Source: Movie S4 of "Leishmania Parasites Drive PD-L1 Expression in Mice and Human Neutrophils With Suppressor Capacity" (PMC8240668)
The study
The authors examine the immune-inhibitory ligand PD-L1 on mouse and human neutrophils exposed to Leishmania parasites, using flow cytometry of cultured cells and tissues, intravital microscopy of mouse ears, and patient skin biopsies.

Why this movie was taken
It looks at circulation in the ear of a living, anaesthetised BALB/c mouse with chronic L. amazonensis infection (60 days); the text describes this view as contralateral to the lesion. Anti-Ly6G-FITC (neutrophils; presumably green) and anti-PD-L1-APC (presumably red) were injected into the ear about 2 h before imaging; the colour assignment is not stated. Single panel, confocal, 10x objective. White arrows point to circulating neutrophils; arrowheads mark autofluorescent skin hairs, which are bright and are not antibody signal. Arrows and arrowheads are drawn on the movie. The printed clock runs from 0 to about 10 min; with about 60 distinct frames, the interval is roughly 10 s (inferred). Scale bar 130 µm.

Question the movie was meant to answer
Do neutrophils in the circulation of a chronically infected ear carry PD-L1 signal or not?

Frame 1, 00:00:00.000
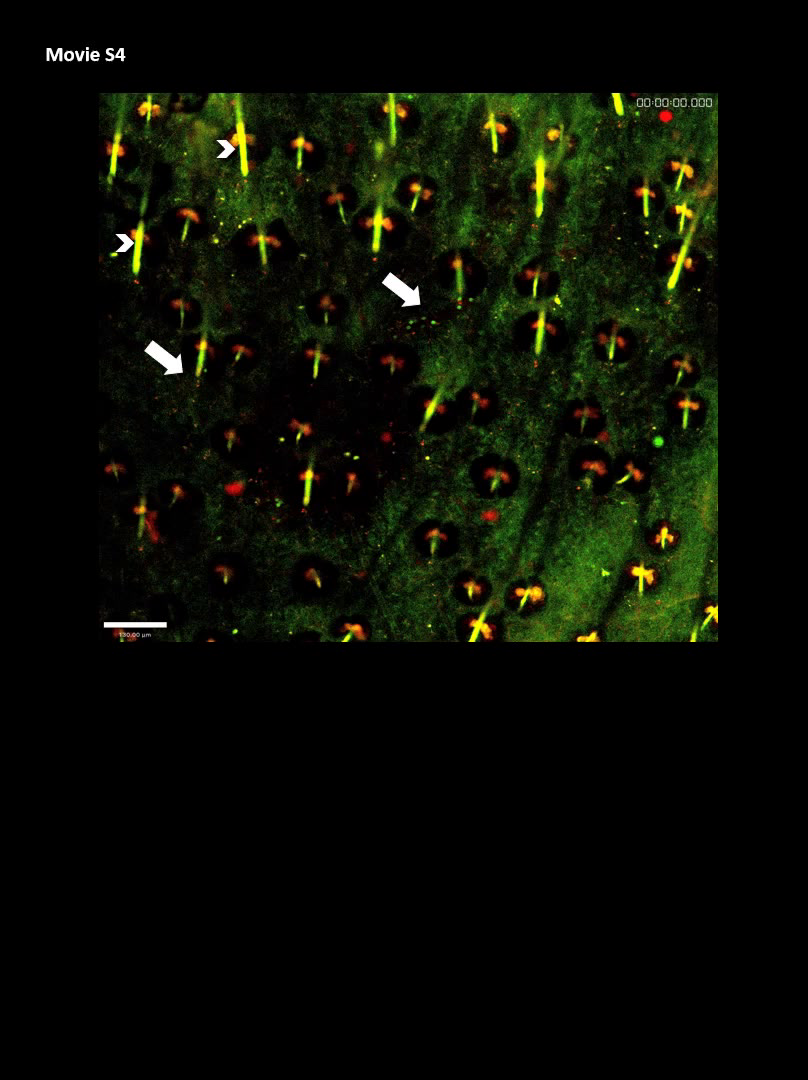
The ear skin of this chronically infected mouse is a thin sheet of dermis packed with hair follicles and threaded by small vessels, through which neutrophils travel from the bone marrow. Neutrophils normally pass through quickly, or slow, adhere and exit where inflamed endothelium displays adhesion molecules and chemokines. Ly6G identifies them. PD-L1, which inflammatory signals such as interferons can induce, engages PD-1 on T cells and dampens their activity. The experiment asks whether neutrophils still circulating, away from the lesion, already carry PD-L1.

At this starting point the follicles dominate: each hair shaft sits in a dark hollow flanked by paired lobes, probably sebaceous glands, and shines in both channels through autofluorescence, so overlap there says nothing about PD-L1. The cells of interest are sparse specks near the arrows, several of them close to neutrophil size (about 10 µm). Near the central arrow some are mainly in the presumed Ly6G channel, with fainter presumed PD-L1 specks among them. Dark, unlabelled bands elsewhere are probably vessels. A few rounded bodies, roughly 20–40 µm across and mostly in the presumed PD-L1 channel, look too large for single neutrophils; their identity is open. One frame cannot show which specks are flowing.

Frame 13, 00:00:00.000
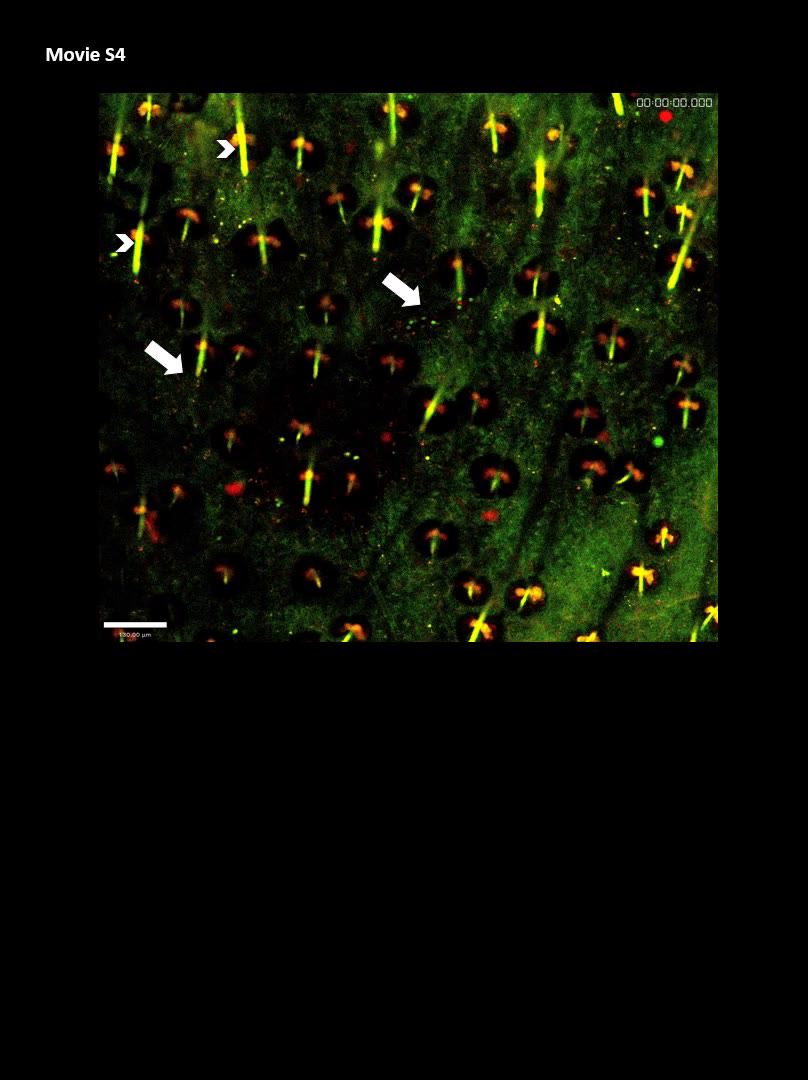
No biological time has passed: the clock still reads zero and every follicle, speck and rounded body is unchanged, so this is the same moment of the ear held on screen. The stillness of the Ly6G-positive specks near the central arrow therefore cannot be taken as adhesion to the vessel wall, nor does it count against their being in flow.

The next advance of the clock will be more telling. In other tissues, neutrophils in free flow cover hundreds of micrometres per second and rolling cells typically some tens, so at the inferred 10 s interval a circulating cell should be gone or replaced by another. A cell that keeps its place across several intervals would more likely be adherent, already in the tissue, or not a neutrophil at all.

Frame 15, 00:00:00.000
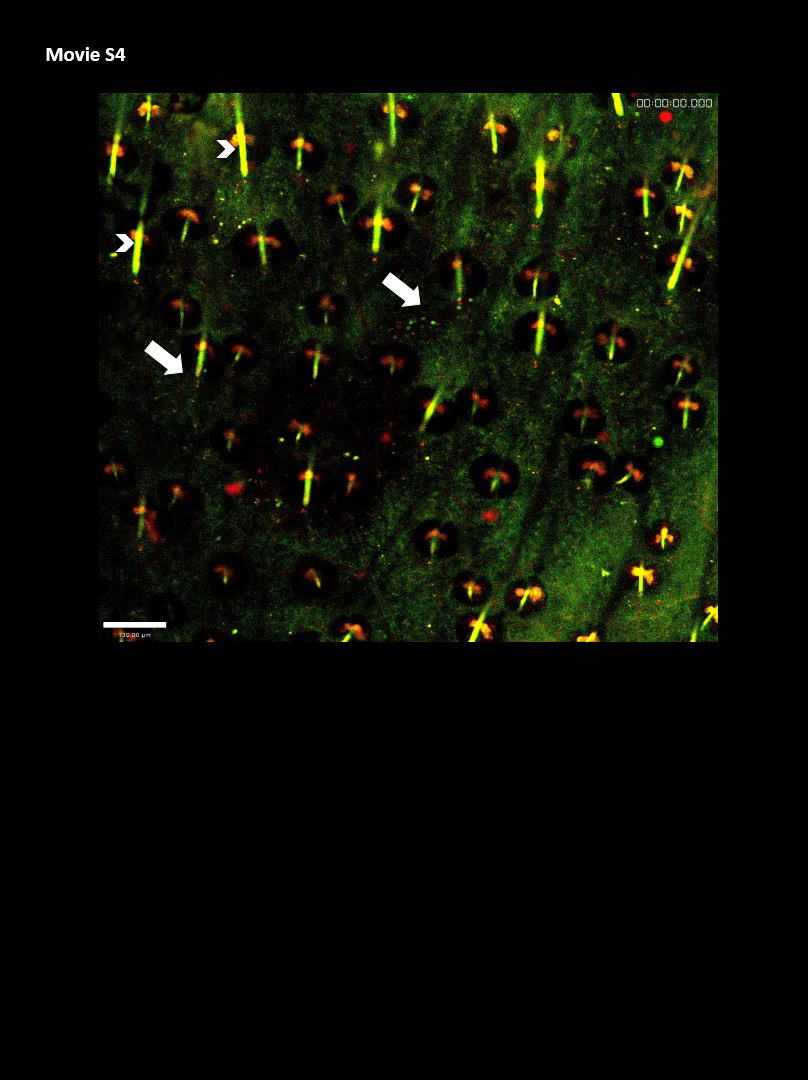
The ear shows no cellular change: the clock is still at zero, and the Ly6G-positive specks near the central arrow, the fainter presumed PD-L1 specks among them and the large rounded bodies all keep their places. The finer grain and the tiny shift, which the drawn scale bar shares, come from the display, so flow and adhesion remain untested.

The specks beside the central arrow already pose a problem for reading PD-L1, because many of the Ly6G and presumed PD-L1 specks sit side by side instead of coinciding. They may be separate objects, such as PD-L1-negative neutrophils next to other labelled cells or fragments. But if the two channels were scanned one after the other, which is not stated, a double-positive neutrophil carried by blood would move between scans and appear as two separated spots. Lack of overlap in a moving cell is therefore weak evidence that it lacks PD-L1.

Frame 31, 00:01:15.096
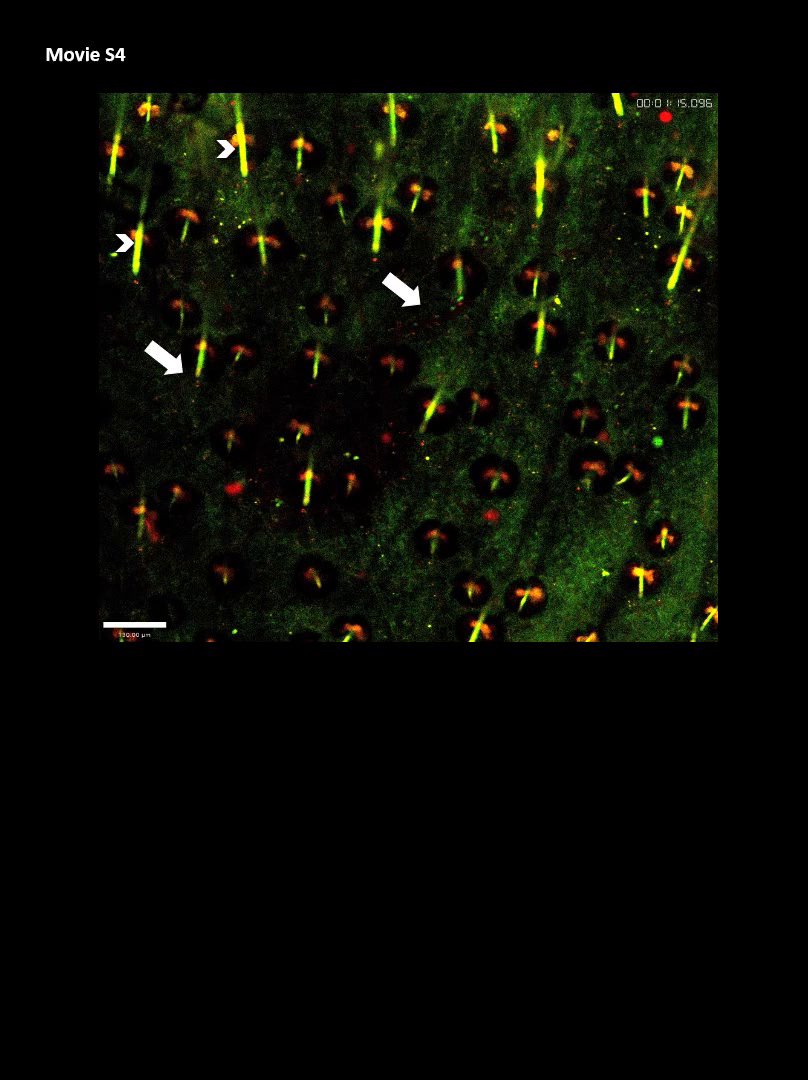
Ly6G-positive cells are passing through the short stretch beside the central arrow: the row present at the start is rearranged by the next scan and largely gone by 45 s, two new cells lie near the follicle end by 1:00, and by 1:15 few remain. Others pass just above the adjacent follicle, with three at 0:30, little at 1:00 and two or three at 1:15. The follicles and large rounded bodies keep their places, so tissue movement cannot explain the turnover, and blood flow is the likeliest cause.

Not every cell keeps moving. At the base of the adjacent follicle a Ly6G-positive pair holds its place from 0:00 to 0:45, and the lower cell has left by 1:00. That fits a brief arrest on the wall or in a narrow capillary. The clock steps by about 15 s, so most individual cells cannot be followed.

The clearest presumed PD-L1 specks stay at the same points after most Ly6G signal has gone, so they are fixed structures or background, not passing neutrophils. The lower paused cell shows no clear PD-L1 overlap, and because it was still, scan timing can hardly explain that.

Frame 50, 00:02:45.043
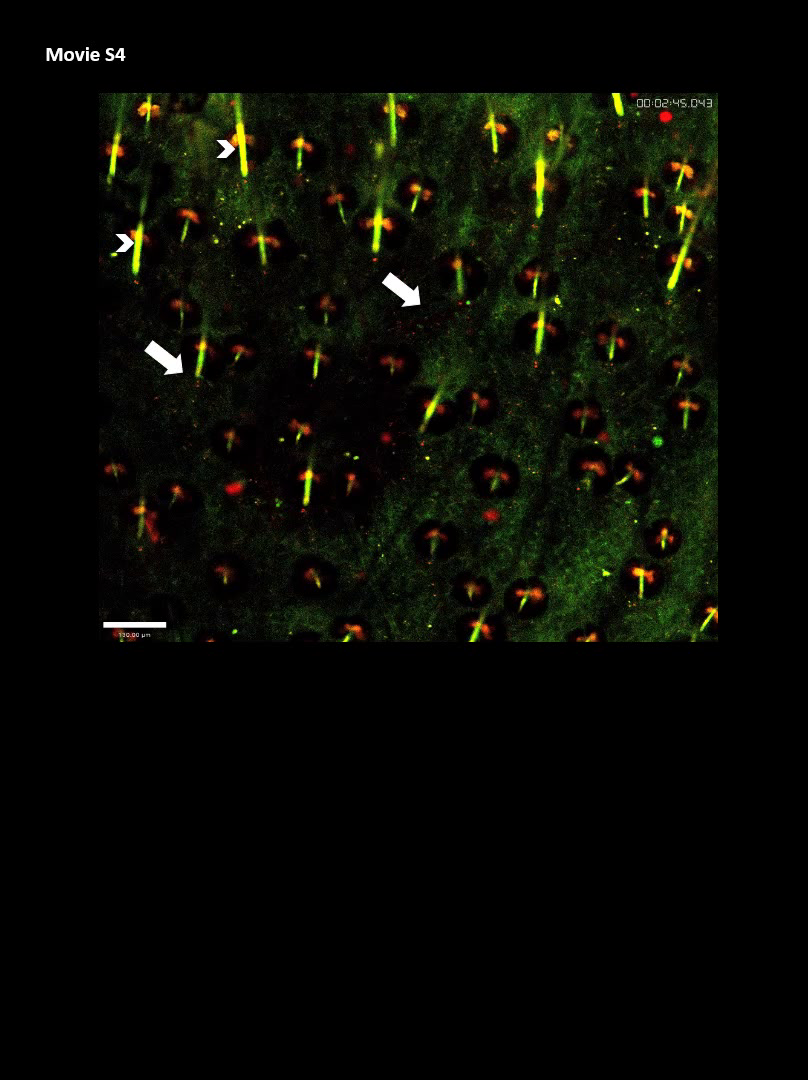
Ly6G-positive cells keep arriving in the vessel stretch beside the central arrow, so the sparse moment at 75 s was a lull and not the end of the traffic. Two lie there at 1:30, cells occupy different positions at 1:45 and 2:00, few are left at 2:30, and by 2:45 one clear spot sits beside the adjacent follicle's base. Above that follicle none is clear from 1:45 to 2:00, and single cells return at 2:30 and 2:45. This stop-and-start supply fits sparse neutrophils carried by blood.

Some neutrophils look held. A Ly6G-positive spot stays at the follicle base until 2:30, shifting by less than 20 µm, either one slowly creeping cell or successive cells at one point. Farther away, below two closely set follicles, a pair of Ly6G-positive spots has kept its place since the first scans, within about 10 µm, as cells arrested in a vessel or already in tissue would.

The clearest presumed PD-L1 specks stay fixed whether neutrophils are many or few. No separate specks come and go in that channel, as displaced signal from a moving double-positive cell should. Neither passing nor held Ly6G cells show convincing PD-L1. The large rounded bodies stay put.

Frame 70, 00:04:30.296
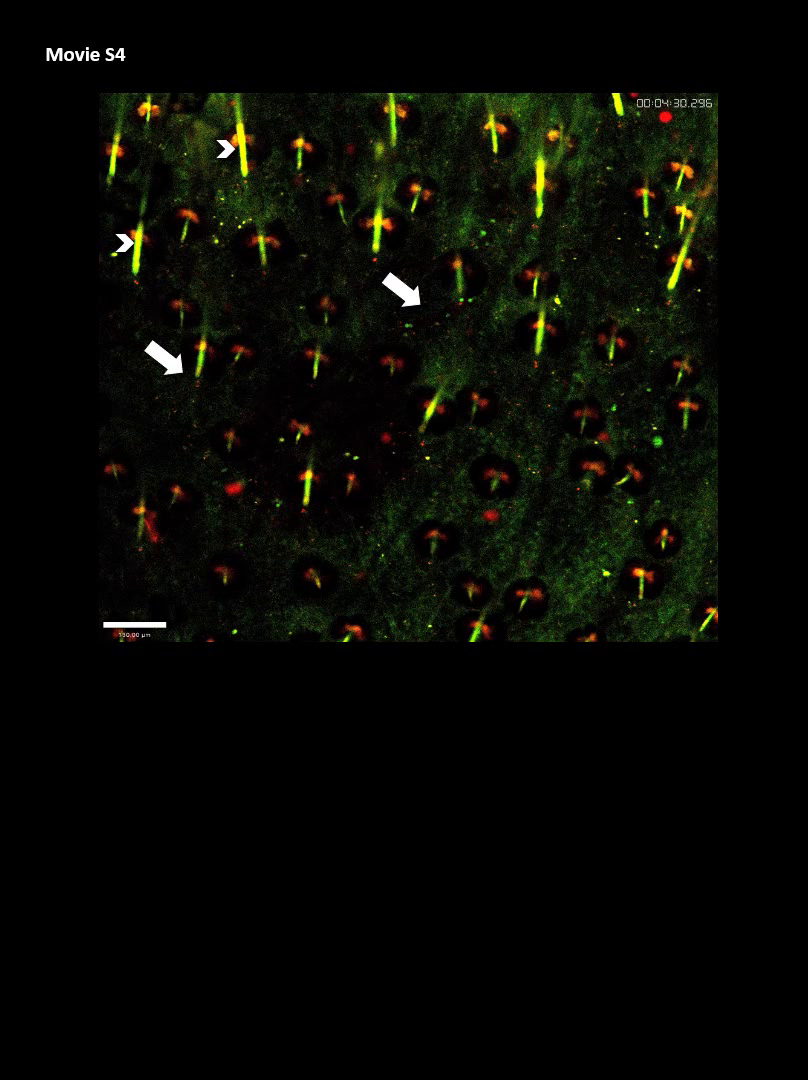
Ly6G-positive cells continue to pass through the stretch beside the central arrow. They occupy changing positions from 3:00 onward, including several at 3:30; only two lie there at 3:45 and one by 4:00, and by 4:30 there is a small group along the stretch and a pair at the adjacent follicle's base. Just above that follicle, which was empty at 3:30, a fresh wave arrives at 3:45 and keeps changing through 4:30. Repeated use of the same line fits blood cells confined to a vessel.

Ly6G-positive spots also appear farther from the arrow, at the edge of one follicle and between others, where none was evident at 2:45. Single spots had crossed the same area at 1:00 and 1:15, so this is renewed traffic. They are probably neutrophils in the capillary networks that surround hair follicles. By contrast, the pair below the two closely set follicles still holds its place, which sets arrested cells apart from passing ones.

The new arrivals and the held pair are mainly Ly6G-positive without clear PD-L1 overlap. Scan timing cannot explain this in the held cells. The clearest presumed PD-L1 specks remain fixed along the central stretch.

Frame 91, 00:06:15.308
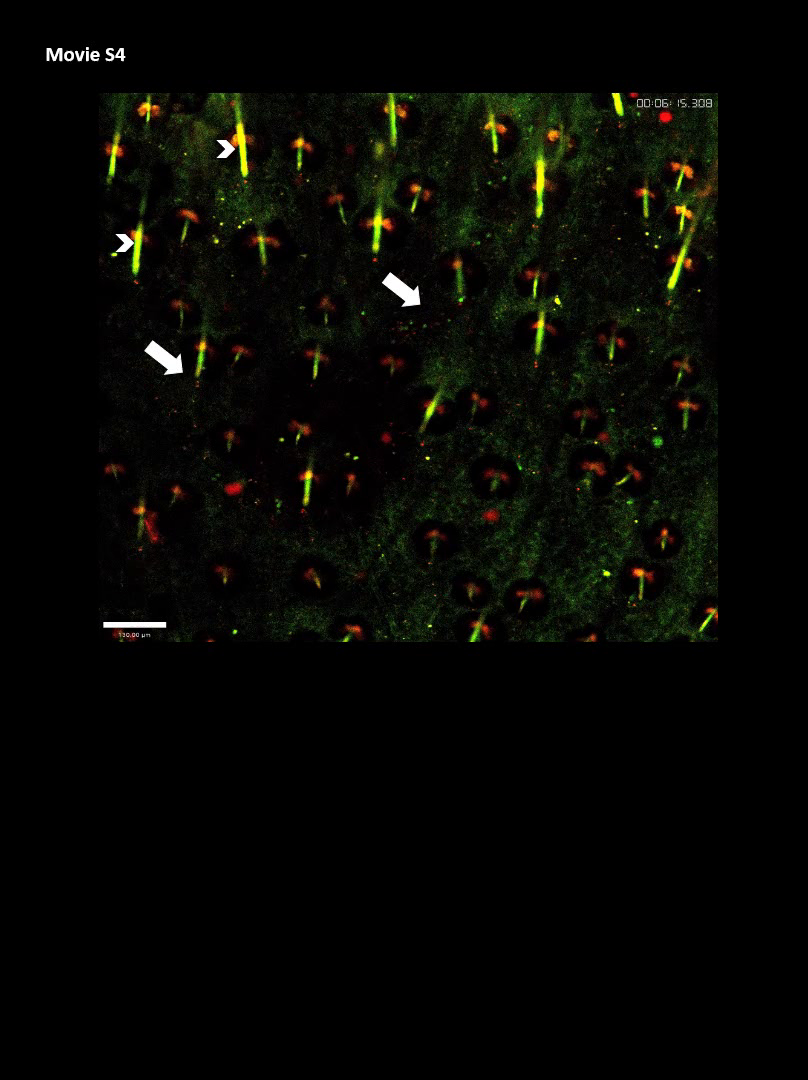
Ly6G-positive cells keep moving through the small vessels, and the spots seen away from the central arrow at 4:30 now look like passing cells, because those at a more distant follicle's edge and between nearby follicles are gone by 5:15 and single new ones cross at 6:00 and 6:15. Spots above the follicle next to the central arrow come and go along a line that runs down toward it, so this may be the same vessel as the central stretch, hidden beneath the follicle, or one connected to it.

Along the central stretch a row forms at the follicle base at 5:00, a cluster lies farther along at 5:15, and about five dimmer spots remain at 6:15. Here some cells slow: Ly6G spots recur within a few micrometres over three or four scans, at 4:45–5:30 and again at 5:30–6:15. Beside another follicle an elongated Ly6G-positive cell arrives at 5:45, shifts about 25 µm and then holds at the rim through 6:15, as an arresting or crawling neutrophil would.

At 5:00 the row at the base touches a fixed presumed PD-L1 speck that was there before and stays afterwards, so this contact is not PD-L1 on the cells. Small objects bright in both channels also stay fixed among the follicles.

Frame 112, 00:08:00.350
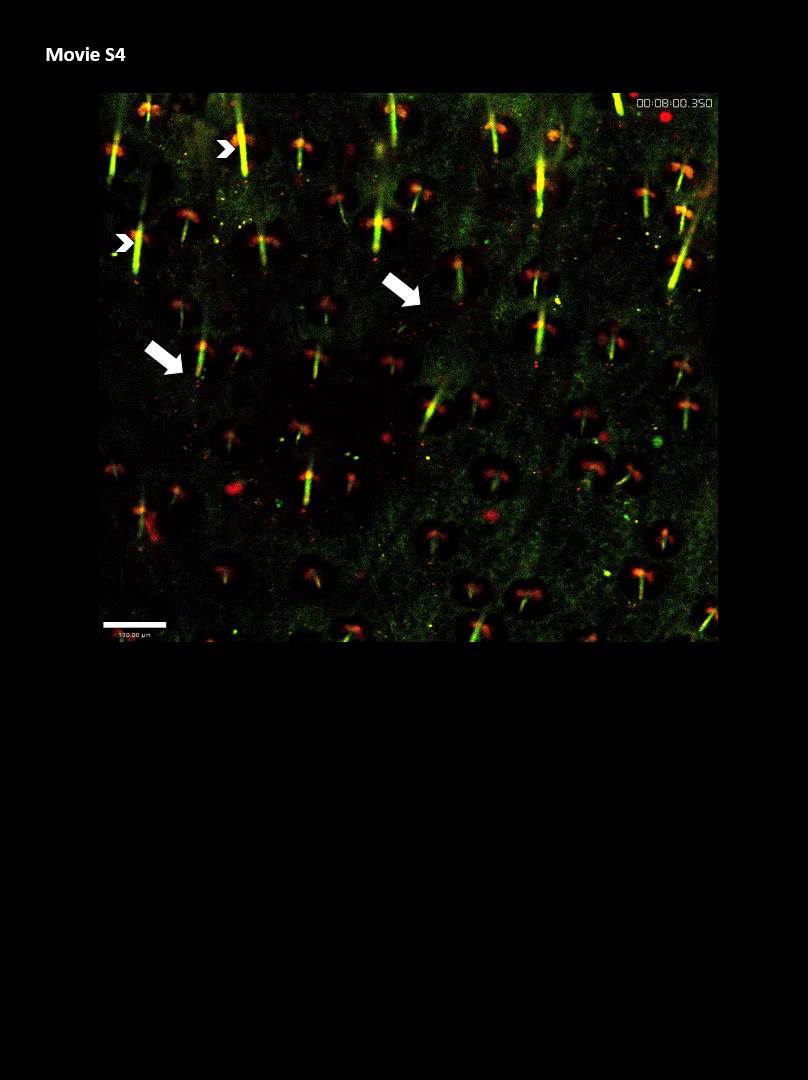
Neutrophil traffic continues but thins over this interval. Above the follicle next to the central arrow, Ly6G-positive spots at 6:30 and 6:45 give way to almost none from 7:00 to 7:45, and one returns at 8:00. The central stretch still holds several cells through 7:30 and empties after that. The decline is probably irregular supply; the tissue signal also dims steadily and may hide weak cells.

Several neutrophils slow or stop as the flow thins. One Ly6G-positive spot midway along the central stretch holds its place from 6:45 to 7:15. At the far end of the stretch a faint one creeps only about 5 µm between 7:30 and 8:00, the pace of a cell crawling on the vessel wall and not of one in flow. The elongated cell at the rim of another follicle shifts by less than 10 µm until 7:00 and is gone by 7:15, while the pair below the two closely set follicles remains.

The presumed PD-L1 specks along the central stretch look weaker at 8:00, but the clearest keep their positions, so they are dimming with the tissue, not leaving with the cells. The slowed and stopped Ly6G-positive cells bright enough to judge show no convincing PD-L1 overlap.

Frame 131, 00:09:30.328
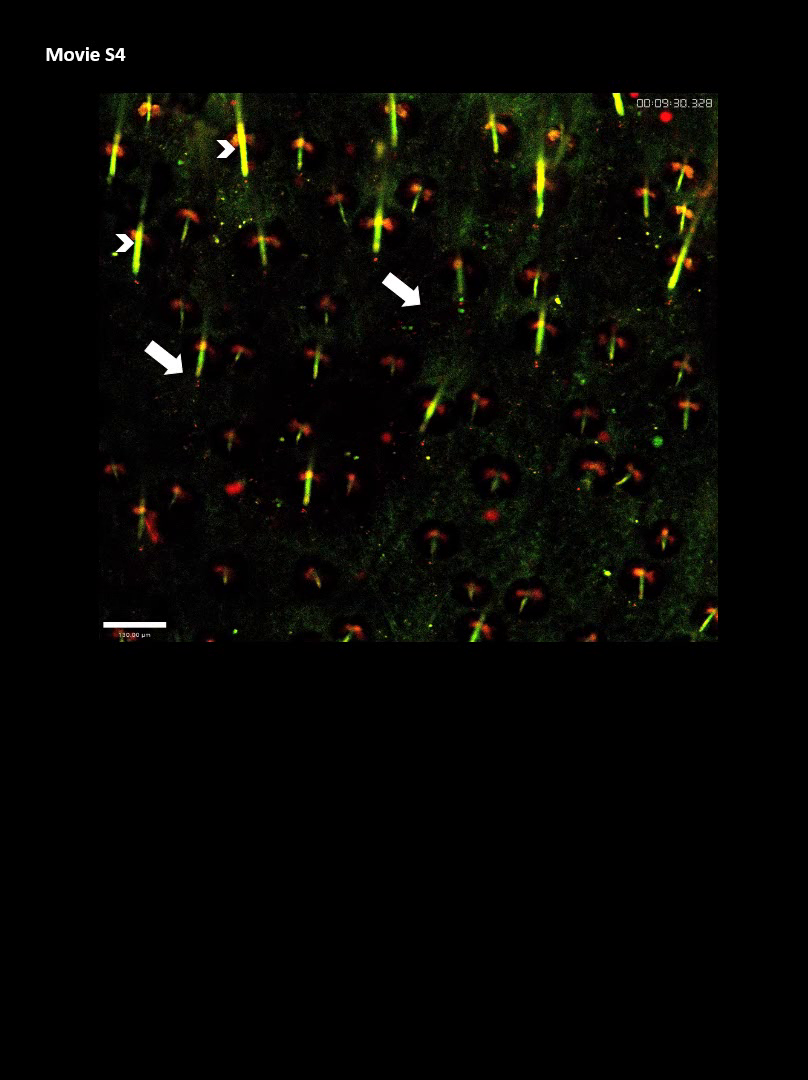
Neutrophil traffic picks up again, so the thinning at 8:00 was another lull. The site above the follicle refills first, with one spot at 8:00 and 8:15 and several from 8:30. The central stretch is nearly empty at 8:15, gains a cell by the follicle base at 8:30 and holds several by 8:45; at 9:30 two sit at the base and a pair farther along. The lull took the same order, emptying the upper site about 45 s before the stretch. This suggests that blood runs from the upper site to the stretch through one vessel or connected ones. If so, cells cover roughly 250 µm in 30–45 s, about 6–8 µm/s, slower than the 57 µm/s reported for rolling in normal mouse ear venules (PMC7700516). That is tentative, because no single cell can be followed.

One of the two long-held Ly6G-positive cells below the closely set follicles, still bright at 9:15, is gone by 9:30. Its long stay was probably reversible arrest in a vessel.

The Ly6G pair at the follicle base at 9:30 flanks a presumed PD-L1 speck that was there before the pair came, so this speck probably belongs to the follicle. The specks along the stretch do not come and go with the traffic. PD-L1 on these neutrophils remains undetected, though not excluded.

